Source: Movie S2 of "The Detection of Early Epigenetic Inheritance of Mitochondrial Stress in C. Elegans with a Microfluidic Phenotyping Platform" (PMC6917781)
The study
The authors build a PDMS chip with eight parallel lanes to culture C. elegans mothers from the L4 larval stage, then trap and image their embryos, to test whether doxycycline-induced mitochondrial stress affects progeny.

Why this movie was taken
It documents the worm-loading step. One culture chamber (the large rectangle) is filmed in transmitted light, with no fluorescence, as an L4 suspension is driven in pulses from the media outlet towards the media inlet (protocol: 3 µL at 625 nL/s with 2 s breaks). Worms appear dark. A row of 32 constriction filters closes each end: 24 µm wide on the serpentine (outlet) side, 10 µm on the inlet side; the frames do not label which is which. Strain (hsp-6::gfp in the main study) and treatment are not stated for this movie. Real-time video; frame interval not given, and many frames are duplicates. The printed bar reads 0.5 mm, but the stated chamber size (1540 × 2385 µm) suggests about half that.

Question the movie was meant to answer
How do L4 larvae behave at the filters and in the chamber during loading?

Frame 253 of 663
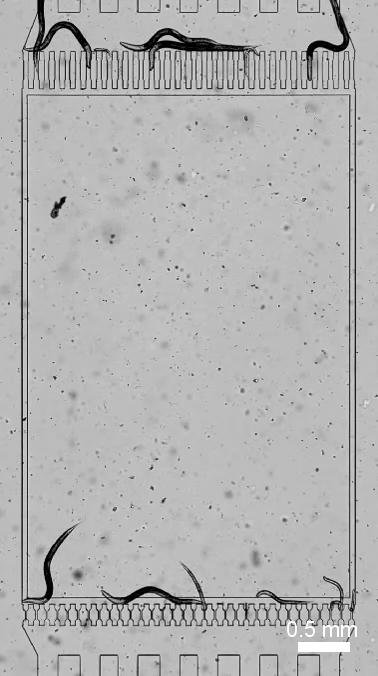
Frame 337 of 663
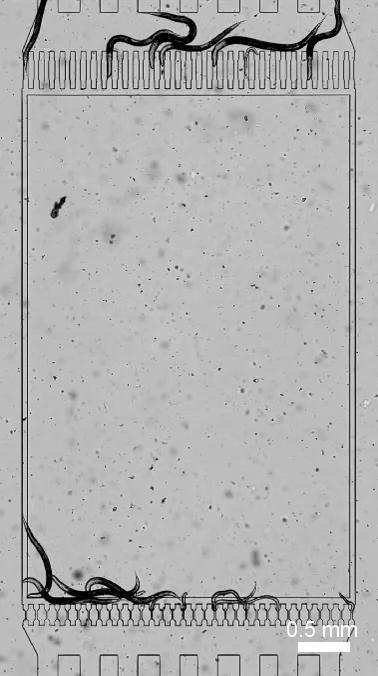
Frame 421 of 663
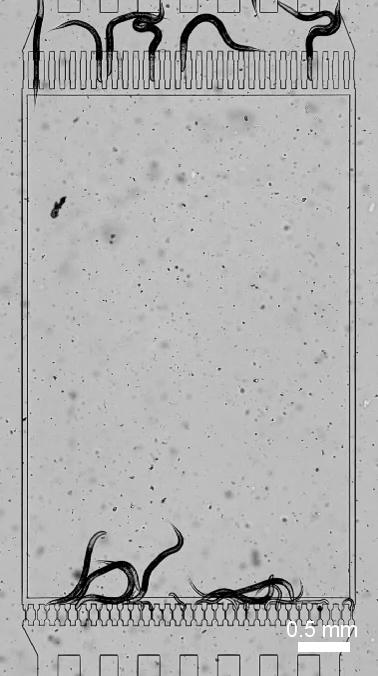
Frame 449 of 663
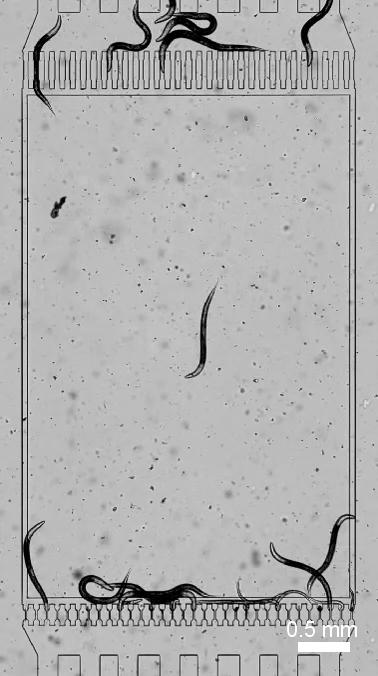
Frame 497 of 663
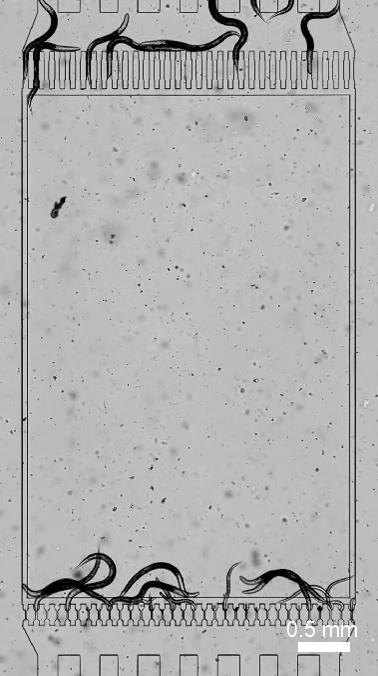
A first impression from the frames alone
Tail-first L4s jam and oscillate where head-first L4s pass quickly. Two head-first L4s clear this outermost channel within about 4-12 frames (233-245, 325-329). An L4 whose fine tail leads shows its tip by about frame 390, slips back and forth (449-497), and is free only by about frame 519. A second fine-tipped leader arrives in the same channel by frame 644, stalls and withdraws by 663. Because the channel is shared, its geometry alone does not explain the difference. Inference: a tail-first animal keeps its head and anterior body free upstream, where they can pull against the flow. The girth profile may also jam differently from that end. Only two tail-first cases are clear.

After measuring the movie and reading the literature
Worms entering filters tail-first usually back out
In one movie of young worms pushed by flow against narrow slits, 31 of 33 tail-first entries ended with the worm backing out and one got through, whereas 9 of 29 head-first entries got through and 16 backed out, usually after a longer stay.

What could not be tested comes first: there is no paralysed control, head marker, flow record or second loading movie, so any cause is inferred, and the counts come from one lane scored unblinded.

L4 larvae are pressed by flow against a row of 32 slits and must squeeze through to reach the chamber. The first reader reported that head-first L4s pass quickly and tail-first L4s jam in the same channel.

The individual events are real. Two head-first worms emerge at 233-245 and 325-329. A worm with a fine tail leading shows its tip by about 381-393, slides back and forth, and is free at about 517-519. A second is partly retracted when the movie ends. The channel is second from the wall, not outermost.

The quoted contrast misleads because its clock starts when a tip emerges. A tail is a thin spike that emerges before the thick body meets the slit; a waiting head stays hidden in the channel. The first 'quick' head-first worm had occupied that channel for about 100-111 frames, against 141 for the tail-first worm. Nine head-first passages took 7 to 121 frames, and other head-first occupants stayed for hundreds without passing.

A census of every channel shows something else. Of 33 tail-first visits, 31 ended in withdrawal, 1 passed and 1 was unfinished, with a median of 5 frames. Of 29 head-first visits, 9 passed, 16 withdrew and 4 were unfinished, with a median of 45. With visits of at least 5 frames, the duration difference remains (15 v 45 frames, P = 7e-4), and withdrawals per occupied frame are about 5 times higher tail-first. Against a passage effect, passing per visit is then P = 0.065, and passages per occupied frame do not differ (P = 1.0, with one tail-first event). Visits repeat within animals, side-wall position is confounded with polarity, and an automatic polarity score agreed only moderately (AUC 0.75).

So tail-first worms are seen mostly to leave, not to jam. A plausible cause is that forward locomotion carries a tail-first worm out upstream and holds a head-first worm in; retreating worms with free heads fit this. Passive release of a tapered tail, crowding and flow pauses remain open; head-first tips oscillate too.

The source text searched, the supplement text and Figures 1 and 2 do not address leading end. Head-first entry bias was already measured in a microchannel (70 v 30%, PMC3335040), and worms lodge head-in in strainer mesh (PMC9910635). What is left as new is the withdrawal asymmetry at a parallel filter, a modest point for chip design.

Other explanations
Not mutually exclusive.
1. Measuring artefact, for the specific '4-12 v ~130 frames' contrast (about 80% likely to explain much of it). A tail spike shows below the filter before the girth engages, while a waiting head tip stays hidden in the channel (y about 65-85). From first entry the same channel gives 111 v 141 frames. Against as a full account: the tail-first worm seemed to have its thick body in the slit at about 441-455 and then slid back.
2. Passive shape as main cause of withdrawal (about 30%): a thin taper wedges less than a blunt head and is more easily dislodged by neighbours or in flow pauses. For: about half of tail-first visits (15 of 33) last under 5 frames. Against: the duration difference persists for visits >= 5 frames and deep tails also leave. Not excluded.
3. Flow pulses causing the back-and-forth: unresolved. Head-first tips also oscillate by about 10-15 px, with a ch8 spectral peak near 30-32 frames, so oscillation is not special to tail-first worms; cross-channel correlations have inconsistent lags.
4. Size or crowding: not excluded. Many tail-first visits are in the two or three channels nearest a side wall, so position is confounded with polarity.
5. Misread polarity: unlikely for the key worms; possible for some one-frame visits.

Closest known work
Nearest: PMC3335040 (opened): worms enter a curved imaging channel head-first in 70+/-6% v tail-first 30+/-6% (n = 69, P < 0.01), and it notes that techniques to influence anterior v posterior entry already exist. Same: head-first entry bias in a microchannel. Differs: no dwell or withdrawal data, no constriction row.
PMC9910635 (opened): worms caught by heads in cell-strainer mesh with tails swimming; authors suggest worms actively interact with the mesh in some cases. Same: head-first lodging in a size filter. Differs: no head v tail comparison.
PMC8327290 (opened): 159 of 187 worms head-in, but loaded that way on purpose, so not a test.
Left as new: only the withdrawal asymmetry (31/33 v 16/29 visits) at a parallel filter in one movie. Searches covered PMC titles and abstracts only and found no direct head-v-tail passage-time study.

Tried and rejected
Tip-depth cross-correlation between channels, to detect common flow pulses: inconsistent lags and signs. Chamber dark area, to count arrivals independently: rises but too noisy from overlap, so the total of 10 L4 passages is not independently checked. Automatic tip-darkness score of polarity: AUC 0.75, only moderate agreement with the eye. Maximum tip depth as evidence: dropped as a group statistic, because at least one value (ch0, y108) belongs to a neighbour's curled head. Channel 9 visits dropped as spill-over from channel 8 and a small larva; small young larvae (ch24 39-45, ch21) excluded. Frame interval is unknown, so no seconds. Only every second frame was decoded: durations are +/- 2 frames and very fast passages could be missed.

